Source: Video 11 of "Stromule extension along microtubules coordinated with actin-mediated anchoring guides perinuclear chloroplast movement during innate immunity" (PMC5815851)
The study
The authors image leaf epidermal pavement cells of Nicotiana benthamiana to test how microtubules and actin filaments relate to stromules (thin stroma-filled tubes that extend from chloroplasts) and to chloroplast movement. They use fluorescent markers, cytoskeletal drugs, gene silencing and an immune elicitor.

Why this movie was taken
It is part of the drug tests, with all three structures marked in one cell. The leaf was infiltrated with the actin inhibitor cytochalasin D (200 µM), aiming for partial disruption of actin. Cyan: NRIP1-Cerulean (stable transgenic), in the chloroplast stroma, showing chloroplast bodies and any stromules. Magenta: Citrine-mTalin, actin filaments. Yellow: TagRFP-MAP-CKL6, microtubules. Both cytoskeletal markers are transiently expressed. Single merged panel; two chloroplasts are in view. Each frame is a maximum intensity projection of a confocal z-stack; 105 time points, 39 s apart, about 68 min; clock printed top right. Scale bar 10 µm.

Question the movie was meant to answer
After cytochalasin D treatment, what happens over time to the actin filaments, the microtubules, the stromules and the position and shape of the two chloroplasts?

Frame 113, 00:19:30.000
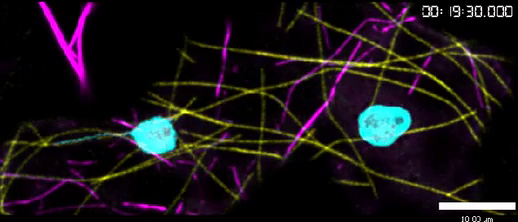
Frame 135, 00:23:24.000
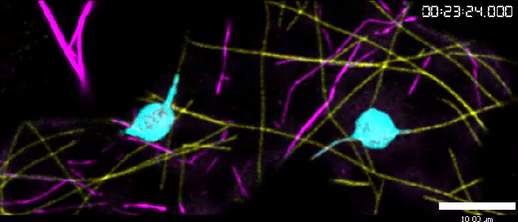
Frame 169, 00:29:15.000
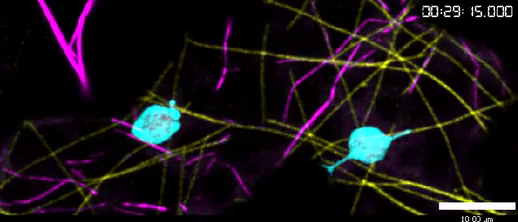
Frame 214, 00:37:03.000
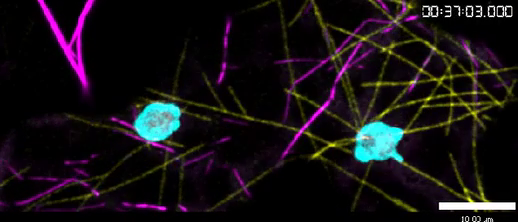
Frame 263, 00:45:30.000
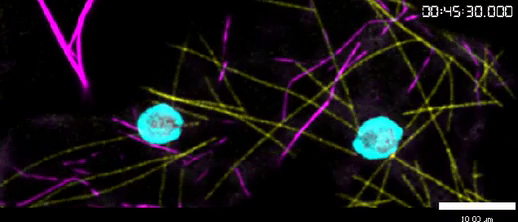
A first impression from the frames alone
A transient fan of microtubules converges on one chloroplast, then dissolves as that chloroplast becomes quiet. Seen: from about 26:39 several MAP-CKL6 filaments, roughly five by 32:30, including a close parallel pair by 34:27, run from different directions to one side of this chloroplast. A bright node where filaments bundle lies beside the body at 34:27-40:18. By 41:36-45:30 most of the fan is gone, stromules are absent and the body is nearly still. The notes describe single tracks, not this focused array. Known: plastid surfaces organise microtubules in some bryophyte and algal cells, and plant nuclear surfaces can nucleate microtubules. Inference: the envelope may capture or nucleate microtubule ends here, or an unlabelled body beneath it (nucleus, ER node) may do so. Some filaments seem to continue past the body, so chance crossing is the main alternative.

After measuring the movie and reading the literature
Microtubule fan at chloroplast: probably chance crossings
In one cell, about five microtubules briefly seemed to radiate from one chloroplast, but their meeting point stayed still while the chloroplast shifted, at least one of them grew straight past, and about one random spot in nine showed as much convergence, so ordinary crossing and joining of microtubules is the likelier cause.

After cytochalasin D, the right-hand chloroplast in this one cell comes to sit at the hub of a microtubule fan. The array grows from one filament before 20 min to about five at once at 32-37 min, including a close parallel pair and a bright node, and is down to two by about 42 min. The first reader's description holds, except that two rays outlast 45 min.

The proposal that the envelope nucleates or captures these microtubules is not supported, though it cannot be excluded: the movie is a maximum projection with no polarity, nucleation, nuclear or ER marker.

First, the hub stays in place. The brightest red spot inside the outline lies at one position in 19 of 28 time points over 17 min, while the chloroplast centroid shifts by about 18 px, 2.4 µm; actin fragments show no image drift. In 9 time points the search picked another spot, four of them at the stromule base.

Second, the six rays do not behave alike. Ray F grows in from the lower right, goes behind the body and comes out at the upper left. Its speed before, across and after is 18, 17.5 and 19 px per 39 s, so it did not pause. Ray A probably did the same, less cleanly. Ray E may have, but would have needed a pause. Ray D grows inward, and probably joins the bundle on the left. Ray B grows outward, and C has no visible continuation; these two are the evidence that something may start or end here. Crossing, bundling at shallow angles and branch nucleation are established for cortical microtubules (PMC4715342; PMC4203123).

Third, convergence was high but not exceptional: 5.56 rays against 3.70 at random discs, with 11.5% of discs as high. Against me, the count had risen from below random, and the hub ranked first of all sites for one-sided rays, although narrowly and with help from occlusion by the cyan body.

The link to quieting is one coincidence. The body was faster during peak fan than just before it, slowed as the fan thinned, and later moved again. Cause is untested.

No similar fan was seen by eye in 0 of 5 other movies, sampled and unscored. The paper's figure from this movie skips 26-41 min; the related drug figures show either actin without microtubules or microtubules without chloroplasts. No passage read reports it.

The original z-stacks with a gamma-tubulin complex marker would settle whether B and C mark a site under the chloroplast.

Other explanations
(a) Envelope nucleates or captures ends: about 5%. For: B grows outward, C and B appear to end within the outline, E emerges at the stromule base. Against: node does not move with the body; F passes without pausing; D grows inward. Capture of one or two of six ends is not excluded.

(b) Local nucleation or bundling spot in the cortex, independent of the chloroplast: about 13%. For: fixed, bright node; B starts beside A. Against: only B clearly starts there; F, A and D come from elsewhere.

(c) Unlabelled nucleus or ER node at the hub: about 5%. For: no marker; mTalin haze around the body. Against: no nucleus-sized disc in the haze. Nuclei are visible as large filled bodies with the tubulin marker in Figure 7-figure supplement 1 (identification mine), but that is another marker. An ER node is not excluded.

(d) Projection or display artefact for the rays themselves: about 2%. The rays persist over many time points. Apparent endings at the body are partly occlusion.

The fan as a cause of quieting, or a result of cytochalasin D, is untested: one event, and no matched mock movie with a fan score. Body speed was higher during peak fan (0.65, frames 199-218) than just before it, and the body later moved again at 1.0 µm/min without such a fan.

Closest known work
Nearest opened: PMC4715342 (passages). Arabidopsis cortical microtubules: shallow encounters (below about 40 deg) bundle; steeper ones cross over or undergo catastrophe, crossovers being far more numerous. Same: F crosses, D probably bundles. Differs: species, no chloroplasts. Left as new: only that such a cluster of crossings lay over one chloroplast in one cell.

PMC4203123 (passages): branching about 62-65%, parallel 30-34%, de novo about 4% of nucleations in wild type, branch angle about 40 deg. Could explain B; no chloroplast link.

PMC5815851 (source, passages and four figures): stromules track microtubules; no convergence on bodies.

Abstract openings only: PMC3212562 (nucleation at cell edges), PMC8211667 (nucleation sites along the lattice), PMC5995270 and PMC10726010 (envelope patches; plastid-ER contacts). Searches for plastid microtubule organising centres returned no match; the bryophyte and algal precedent is background knowledge, untested here.

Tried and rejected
A check: convergence map discarded (wrong Hessian axis order, only diagonal lines found). Redone; a synthetic six-ray star scored 6.

A check: random-disc test discarded (ring inside the masked cyan rim, almost no rays where they are plainly visible). Redone in a check with a larger ring, which recovered 4-7 rays at the fan. Only the speeds of a check are used.

Random discs share one cell and its filaments, so percentages are descriptive, not p values; only chloroplast centres are masked.

My first report said two rays were shown to pass straight through. The tip measurement supports this cleanly for F only; A is now probable and E only possible.

A nucleus was looked for in the mTalin haze and not seen.

